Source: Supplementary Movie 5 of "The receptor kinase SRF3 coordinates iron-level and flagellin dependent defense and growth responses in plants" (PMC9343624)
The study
The authors study SRF3, a leucine-rich repeat receptor kinase of Arabidopsis thaliana, and test what it does in roots when the supply of iron changes.

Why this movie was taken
It follows the SRF3 protein in living roots of 5-day-old seedlings. SRF3 is fused to the fluorescent protein mCITRINE and expressed from the UBQ10 promoter (pUBQ10::SRF3-mCITRINE); grey-white brightness reports the fusion protein. Separate movies show a nuclear control marker (H2B-mSCARLET) and a reporter of SRF3 promoter activity. Seedlings grown with sufficient iron were moved to imaging chambers with iron-sufficient medium (left, +Fe) or low-iron medium without an added iron chelator (right, -Fe). Each side shows one root, tip pointing down. Images are spinning-disk confocal z-stacks, stitched from tiles, so joins between tiles can be visible. One frame every 10 min for about 4 h; the printed clock runs from 0 to 230 min. No scale bar.

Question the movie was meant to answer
Does the SRF3-mCITRINE signal in the root differ over time between the two iron conditions, and if so, when and where?

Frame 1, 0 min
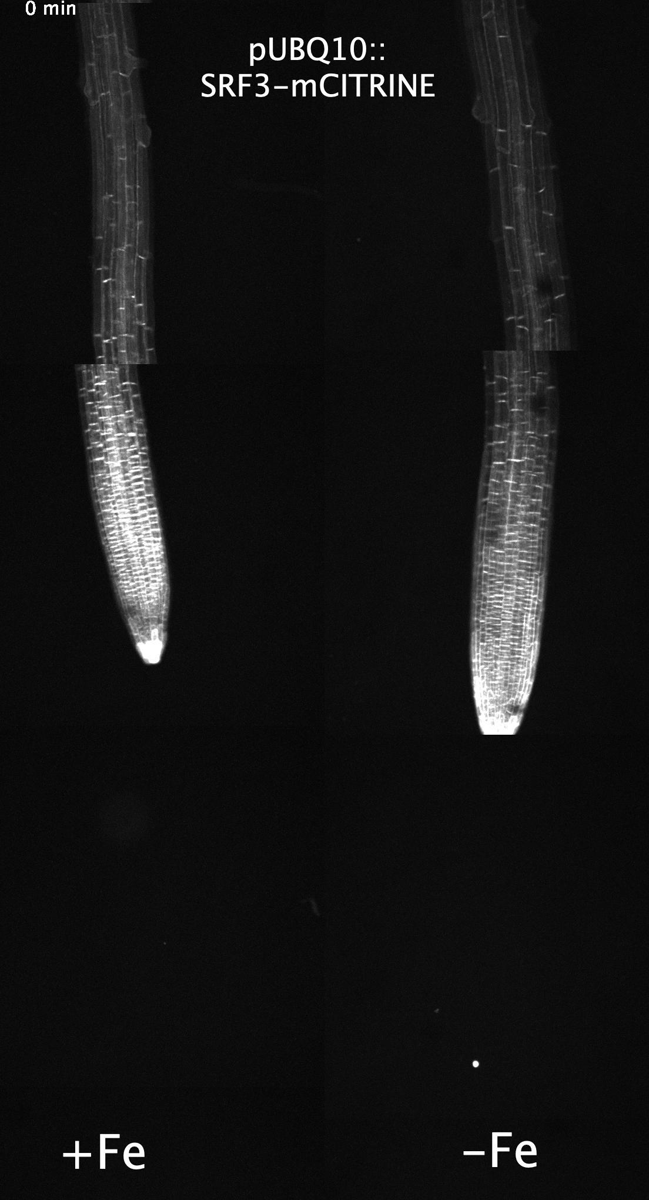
Each root is a gradient of cell age: dividing cells of the meristem sit behind the root cap, then cells elongate, and farther from the tip they differentiate and form root hairs. SRF3 is a receptor kinase, a class that typically spans the plasma membrane, with leucine-rich repeats facing the wall and a kinase domain in the cytoplasm. Because the UBQ10 promoter drives broad expression largely independently of SRF3's own promoter, a selective loss of SRF3-mCITRINE under low iron would point to control of the protein, such as altered synthesis, endocytosis or degradation. Omitting iron without adding a chelator probably leaves traces available, so this tests a mild, early shortage.

At 0 min, both roots carry the fusion protein in the same pattern, but not at equal strength. It outlines cells, especially at transverse walls, where two neighbouring membranes lie close together and plasmodesmata are concentrated; SRF3 is reported to accumulate at plasmodesmata [PMC13666039]. Polar enrichment is possible but unresolved here. The packed small cells of the meristem and the tip are brightest, and signal declines toward the long, mature cells, where vacuoles fill most of the volume and membranes are sparser. At matched distances behind the apex, the control is already about a fifth to a third brighter from the mid-meristem into the early elongation zone. That gap cannot be credited to iron yet, so each root has to be judged against its own start. The abrupt steps at tile joins, and the squared-off −Fe tip, come from stitching.

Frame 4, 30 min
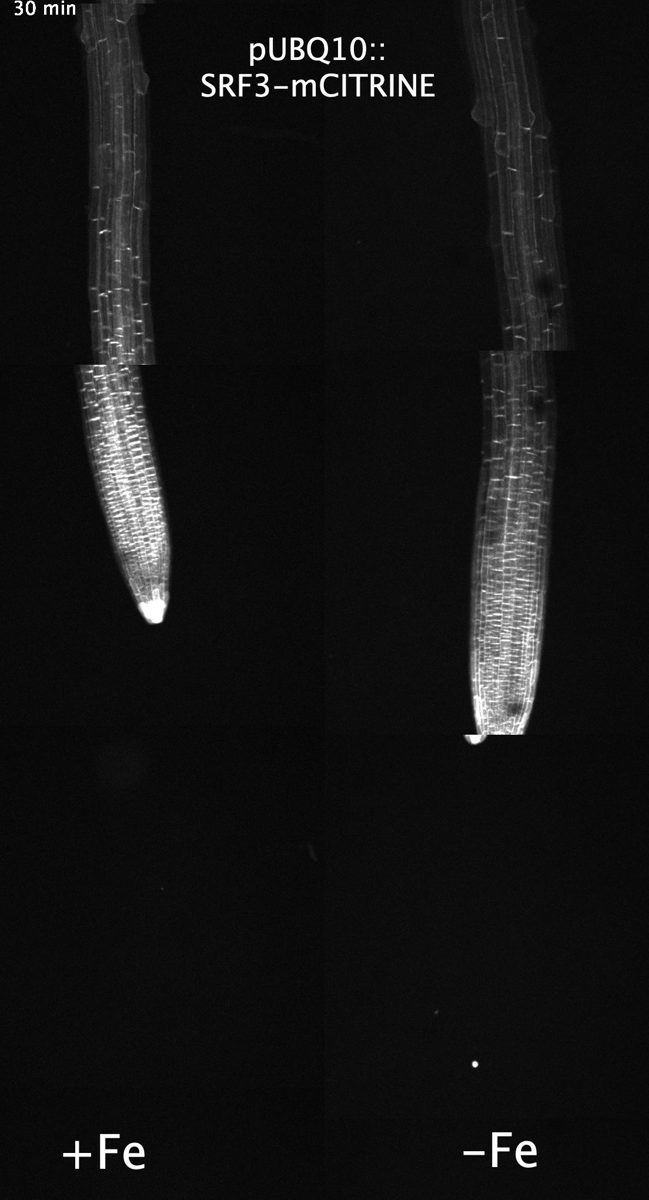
Both roots retain SRF3-mCITRINE at their cell boundaries through the first half hour, so low iron has not yet caused a clear loss of the receptor. Meristem cells remain strongly outlined, and transverse membranes still stand out in the elongating cells. The −Fe apex looks somewhat less bright, but its tip is crossing a tile join, so this cannot be read as protein removal. Any early endocytosis or degradation is either too slight to see at this scale or has not begun.

The −Fe root appears to be growing: its emerging hair bulges stay put while the tip advances into the next tile, as expected if cells behind the meristem are elongating. The +Fe tip moves back instead, mostly between 10 and 20 min, but its hair bulges move back with it, by slightly more. That is a displacement of the whole root, probably by slippage or repositioning, possibly with a little elongation. Tip position alone therefore cannot compare growth between the conditions.

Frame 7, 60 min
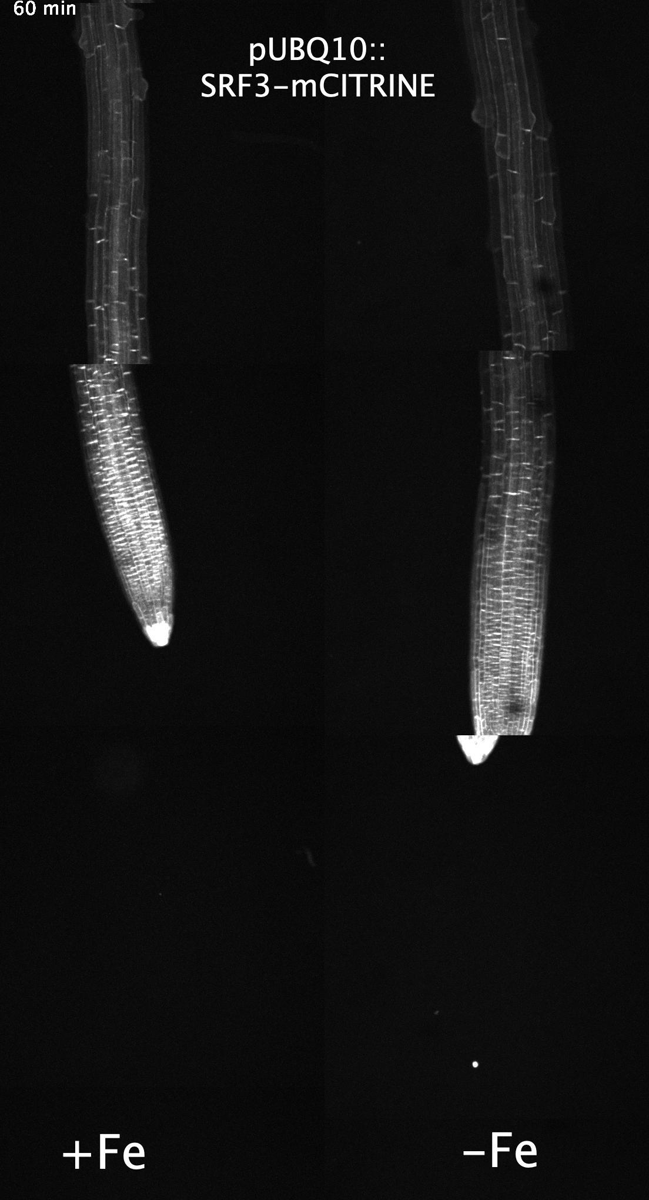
Both roots are now elongating steadily, so the first hour of low iron has not stopped growth. Each tip advances a similar distance in every 10-min step while the hair bulges behind it barely shift. Cells leaving the meristem are probably taking up water into enlarging vacuoles as their walls yield, pushing the apex forward. The +Fe root's earlier retreat was therefore a displacement, not a lasting growth problem.

SRF3-mCITRINE still outlines meristem cells on both sides, with transverse membranes prominent. As more of the −Fe apex enters the next tile, its cap proves as intensely labelled as the +Fe cap, which confirms that its earlier dimness came from the join. Both caps are too bright to separate membrane from internal protein.

Older elongating cells look slightly fainter in both roots. Spreading of the receptor over growing membranes, bleaching or focus could explain that. A low-iron-specific loss of SRF3 is still not evident.

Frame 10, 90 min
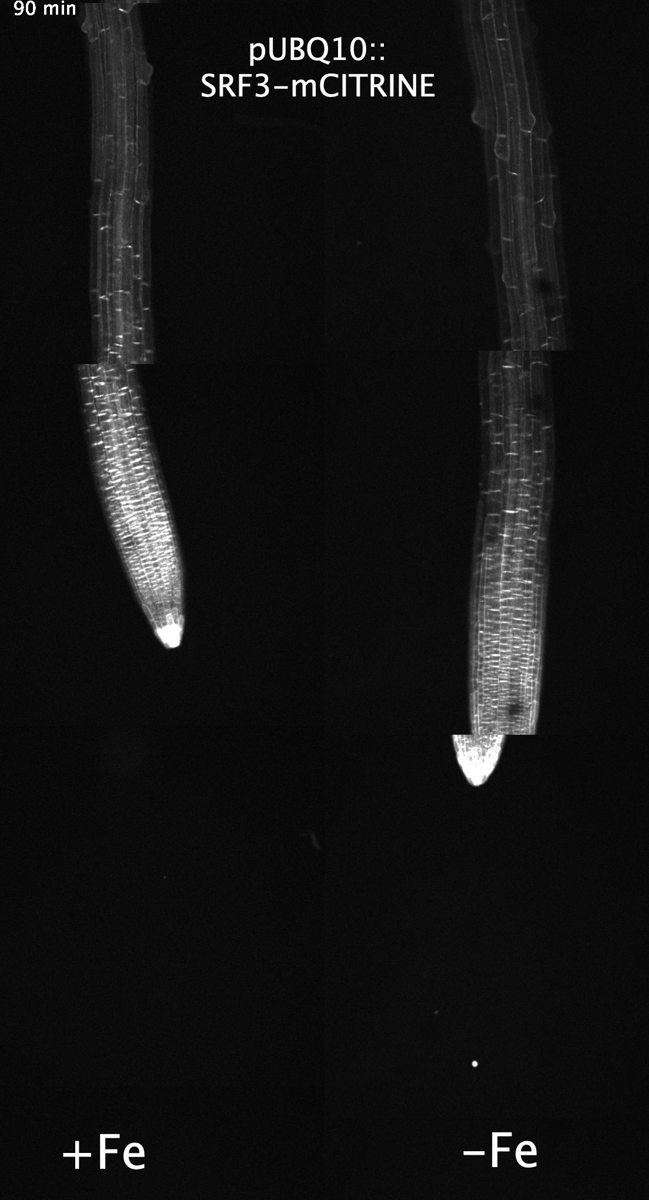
Both roots keep elongating, and low iron has not measurably slowed growth by 90 min. The −Fe apex advances steadily while its hair bulges stay put. The +Fe tip advances until 80 min, then moves back and sideways by 90 min, but its hair bulges retreat too, so the whole root has slipped again. Measured from tip to bulges, the two roots lengthen by similar amounts, as expected if cell expansion behind both meristems continues.

SRF3-mCITRINE still marks the boundaries of meristem cells under both conditions. As more −Fe tissue enters the lower tile, separate cell outlines appear behind the bright cap, so the receptor there is still at least partly at the cell surface. Elongating cells have faded slightly in both roots, and not more under −Fe: at matched distances behind the apex the control has lost nearly a fifth of its starting signal, while most of the −Fe elongation zone has lost less. Expansion, changing cell age and bleaching could all contribute to fading that does not depend on iron. The −Fe meristem nearest the join is dimmer than at the start, but it is passing the edge of a tile. An iron-dependent removal of SRF3 is therefore not evident.

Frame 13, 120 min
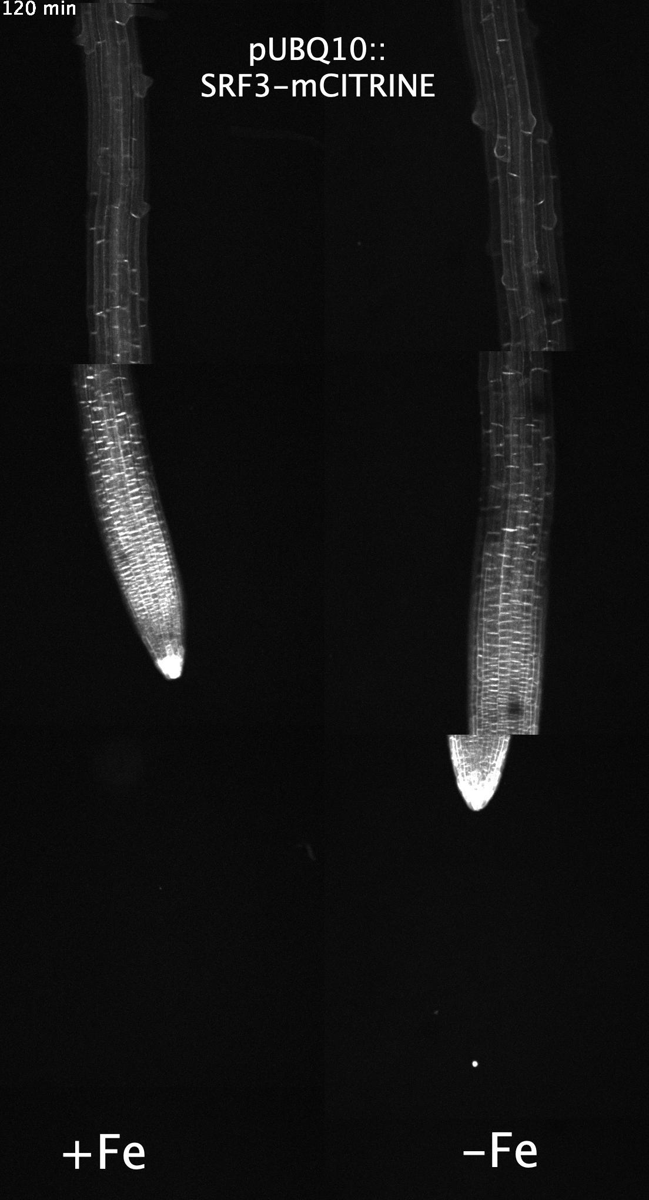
Two hours in, low iron has not slowed growth; the −Fe root is beginning to outpace the control. Its apex advances in steady, slightly lengthening steps while its hair bulges stay fixed, so cells behind the meristem are still elongating. The +Fe tip moves farther and less evenly, but its bulges also shift tipward, so part of that advance is whole-root displacement. Measured from tip to bulges, the −Fe root gains about 1.4 times as much length as the control in this half hour. On the +Fe side, two hair bulges are becoming pointed, as hairs do when tip growth begins.

SRF3-mCITRINE remains at meristem cell boundaries in both roots, arguing against wholesale receptor removal. Cell outlines in the −Fe cap are now easier to separate from its very bright interior, whereas the +Fe cap stays a solid bright block. Elongating cells are fainter than at the start on both sides, but the control has lost about a quarter of its signal and the −Fe root mostly a tenth to a fifth. Where −Fe meristem cells pass the tile join they look weaker, yet tile position may explain that. Two hours of low iron has therefore not produced a loss of SRF3 that exceeds the control's own fading.

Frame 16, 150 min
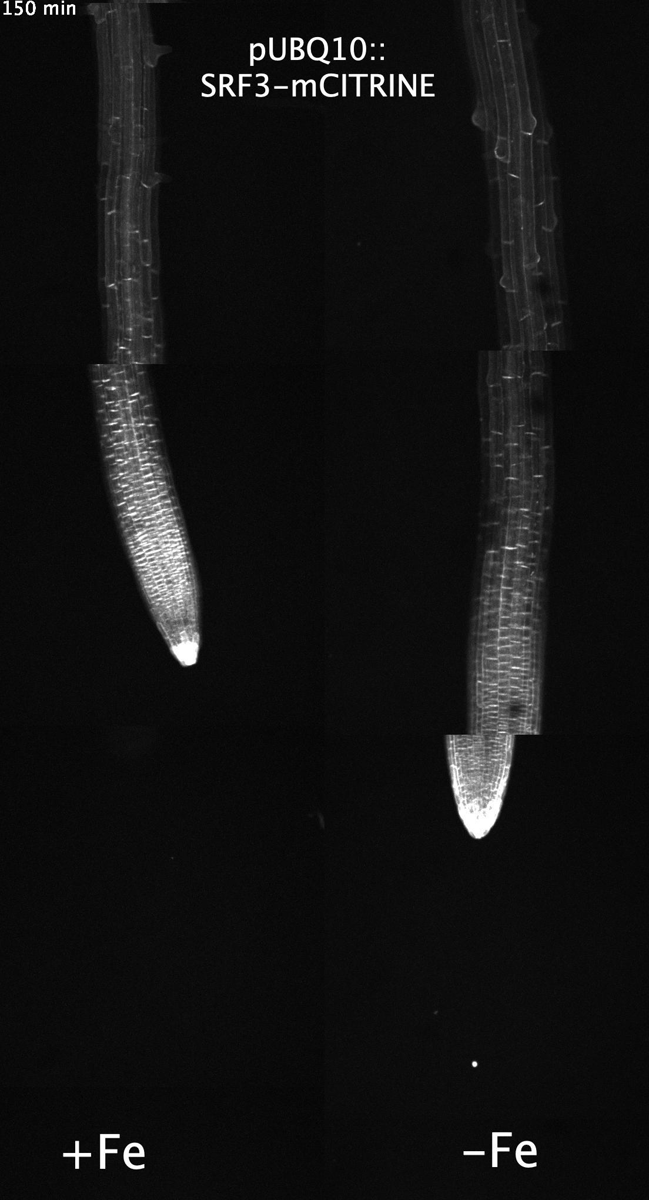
Low iron still does not slow elongation at 150 min: the −Fe apex keeps advancing while its hair bulges stay fixed. The +Fe tip advances until 130 min and then retreats, but its bulges retreat further, so the root lengthens while slipping backward. Measured from tip to bulges, the −Fe root gains about one and a half times as much length as the control. Several +Fe bulges have grown out into short hairs since 120 min, and a faint first hair is emerging from a bulge in the −Fe root.

The −Fe meristem and elongation zone carry weaker SRF3-mCITRINE than the densely bright +Fe tissue, but much of that contrast was present from the start. Relative to its own start, the −Fe elongation zone has kept about four fifths of its signal and the control about seven tenths. Only the −Fe upper meristem, just above the tile join, has lost more than its counterpart. A local decline through endocytosis and degradation could explain that, as could the tile edge or the arrival of older, naturally dimmer cells. Transverse membranes remain labelled in both roots, and both caps stay very bright, so the receptor has not been cleared from cell boundaries.

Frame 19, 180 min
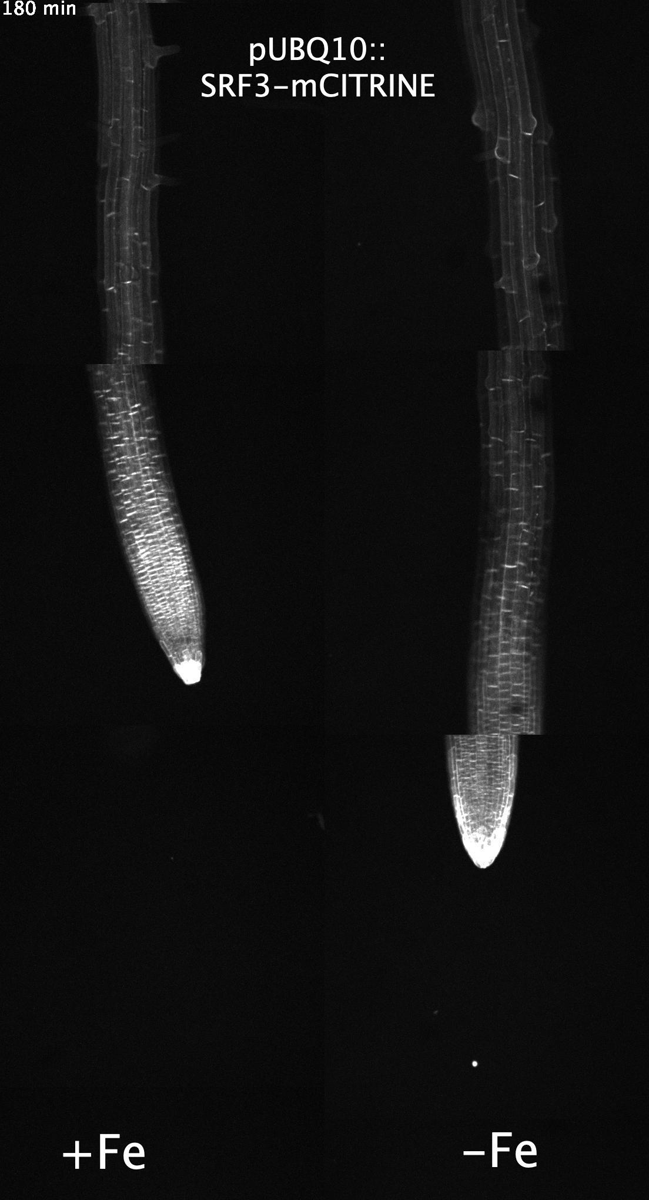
Both roots keep elongating. The hair bulges now stay put on both sides, so tip advance reads growth directly: the −Fe apex gains about 1.7 times as much length as the control. Low iron is therefore not slowing this root, although one root per condition cannot show that it speeds growth. A strongly labelled transverse membrane behind the −Fe meristem moves tipward by less than the apex does, so cells expand both above and below it. Hairs lengthen on both sides: the +Fe hairs extend further, and a −Fe hair that emerged about 150 min grows while a second starts lower down.

SRF3-mCITRINE now falls faster in the −Fe elongating tissue than in the control for the first time. Within this half hour the cells above the join lose about a fifth to a quarter of their signal, against under a tenth at similar distances in the +Fe root. Partial endocytosis and degradation fit this, and faster dilution by growing membranes could add to it. The edges of this tissue also look blurred, so focus may contribute. The loss is local: the −Fe meristem in the lower tile holds its level, its inner cells dimmer than the outer layers as they were near the start, and mature cells around the hair bulges keep their signal. Labelled outlines persist everywhere, so clearance is incomplete.

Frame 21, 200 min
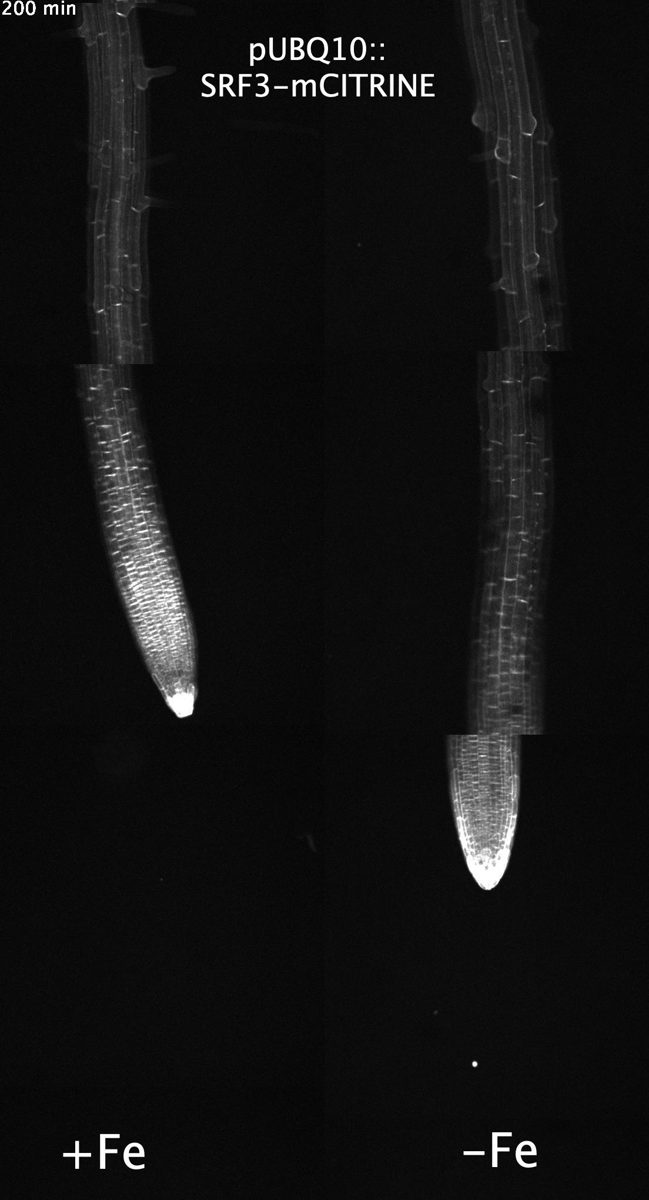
Low iron still leaves both roots elongating. The −Fe apex advances evenly while its hair bulges stay put, so this is growth, and a bright transverse membrane behind the meristem again moves less than the apex. The +Fe apex advances farther, but its hairs shift tipward by well over half that distance. The control has slipped again and probably gained only about half as much length as the −Fe root. Hairs on both roots are slightly longer, consistent with continued tip growth.

SRF3-mCITRINE stays dense in the +Fe meristem and nearly level in its elongating cells, while the −Fe tissue above the join loses roughly another fifth within 20 min. Its elongation zone now holds about half of its starting signal, against nearly two thirds in the control. Cells just below the join are brighter mainly because they lie nearer the apex, although the blur above it shows that depth or focus also matters. The −Fe meristem below the join has not changed since 180 min. Cells immediately behind the +Fe cap are also relatively dim, so weaker signal near the tip is not iron-specific by itself. Dark patches in −Fe cap cells, perhaps nuclei or vacuoles, exclude the fusion protein. A partial loss confined to elongating cells, through endocytosis and degradation, is now plausible, but membrane labelling persists.

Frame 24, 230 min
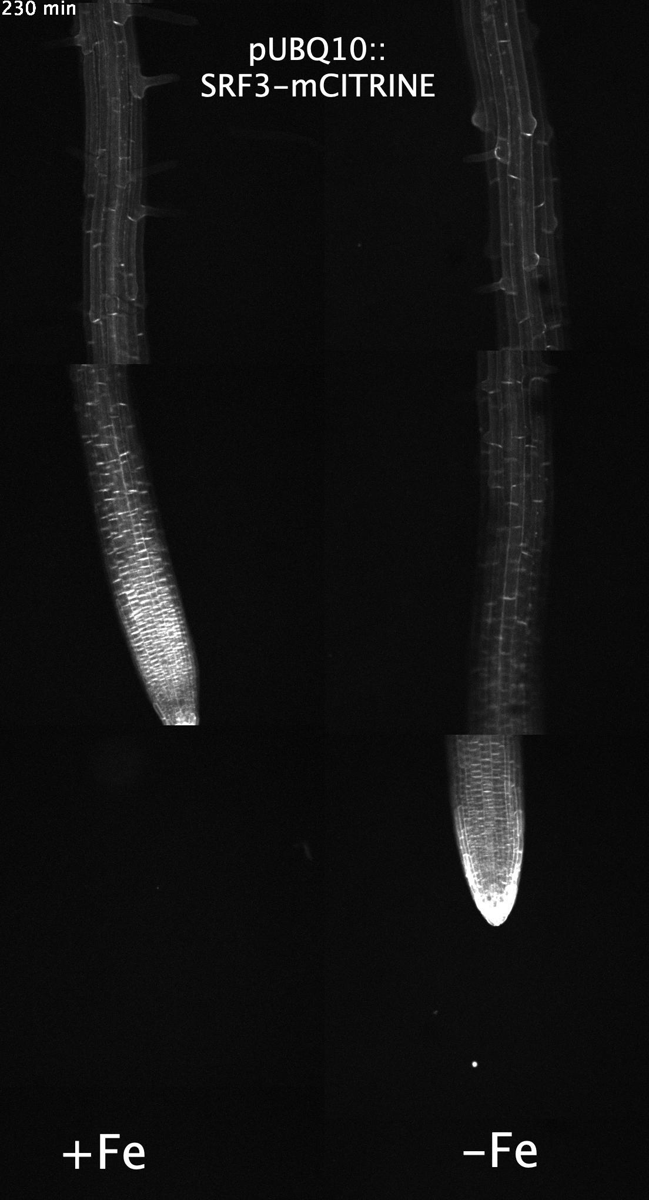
Growth continues in both roots to the end. The −Fe apex advances by a similar amount in each step past fixed hair bulges, and the bright transverse membrane behind the meristem moves about half as far. The −Fe root now elongates at nearly twice its early rate. The +Fe root also moves tipward, but its hairs shift with it, so its true elongation is little more than half as large. Hairs on both roots keep lengthening by tip growth, and a third −Fe hair has appeared. The +Fe cap is cut off at the tile edge as the tip moves beyond it, so the missing bright apex is not SRF3 loss.

SRF3-mCITRINE remains dense in the +Fe meristem. In the −Fe root, the expanding cells above the join fade to about a third of their starting signal, while the control's elongating cells keep nearly three fifths. Over the whole movie, the −Fe elongation zone fades no faster than the control until about 150 min, then falls steeply. The loss is not general: the −Fe meristem below the join is unchanged since 180 min, mature cells keep their signal, and membranes of the hair bulges have become brighter, which argues against simple bleaching. That fits partial endocytosis and degradation in elongating cells, but faster dilution by growth and poorer focus above the join could contribute, so one root per condition cannot settle it.

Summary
Arabidopsis roots grow as cells made in the meristem expand behind it, pushing the cap forward. SRF3-mCITRINE outlines these cells. It is strongest in the cap and meristem, marks transverse boundaries, and fades as cells lengthen and mature. At 0 min both roots share this pattern, but the control is already about a fifth to a third brighter from mid-meristem into early elongation. Low iron did not stop growth: the −Fe root advances past fixed hair bulges and nearly doubles its rate by 230 min, while the +Fe root, corrected for repeated slips, lengthens steadily. Until about 150 min elongating cells fade in both roots, and no more under −Fe. After 150 min the −Fe elongating tissue drops steeply while the control fades slowly. The −Fe meristem in the lower tile and the mature cells hold their signal, so any loss is partial and local. In other work, low ferrous iron produced with a chelator removes SRF3 from the plasma membrane of elongated epidermal cells within 2 h, through clathrin-dependent endocytosis [PMC13666039]. That is a plausible cause here, but neither endocytosis nor degradation is visible.

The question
The movie answers this partly. Compared at matched distances behind the apex, the elongating −Fe cells keep about four fifths of their starting signal at 150 min and the control about seven tenths. At 180 min the two are similar (about three fifths to two thirds). By 200 min −Fe is at about half and the control nearly two thirds; by 230 min they are at about a third and nearly three fifths. The difference therefore appears between 150 and 200 min, in the elongation zone. The −Fe upper meristem fell earlier, but while passing a tile edge and a strip of root missing between tiles. Stable mature cells argue against simple bleaching, yet the falling tissue is blurred and growing faster. One root per condition, without a membrane reference in the same root, cannot establish iron-dependent loss.

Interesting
1. Hairs emerge in both roots. New +Fe hairs grow out between about 120 and 150 min; −Fe hairs follow from about 150 min and at least three are present by 230 min. Yet the most prominent −Fe bulges, present from 0 min, never extend. Low iron might delay tip growth in some cells. Confidence is low; track hairs of matched age in many roots, with and without iron resupply.

2. The −Fe root lengthens faster, from about 1.4 times the control at 90–120 min to about 1.8 times at the end. This is probably one vigorous seedling rather than an iron effect: in the wild-type companion movie the −Fe root gains only about half as much length as its control in 4 h, and published work also reports reduced growth in the first 12 h of low iron [PMC13666039]. Alternatively, broad SRF3 expression might alter the response. Confidence is high for these roots, low for any cause; measure many wild-type, *srf3* and SRF3-overexpressing roots.

3. SRF3-mCITRINE rises by about half at −Fe hair-bulge membranes while elongating cells lose it, and the surrounding mature cells stay level; a +Fe bulge that grew out shows no rise. Bulges may receive new SRF3 by secretion toward the growth site, or stalled bulges may retain it. Confidence is moderate for the brightening, low for the cause; image bulges closely with a membrane marker, and add cycloheximide or endocytosis inhibitors to compare turnover by cell type.

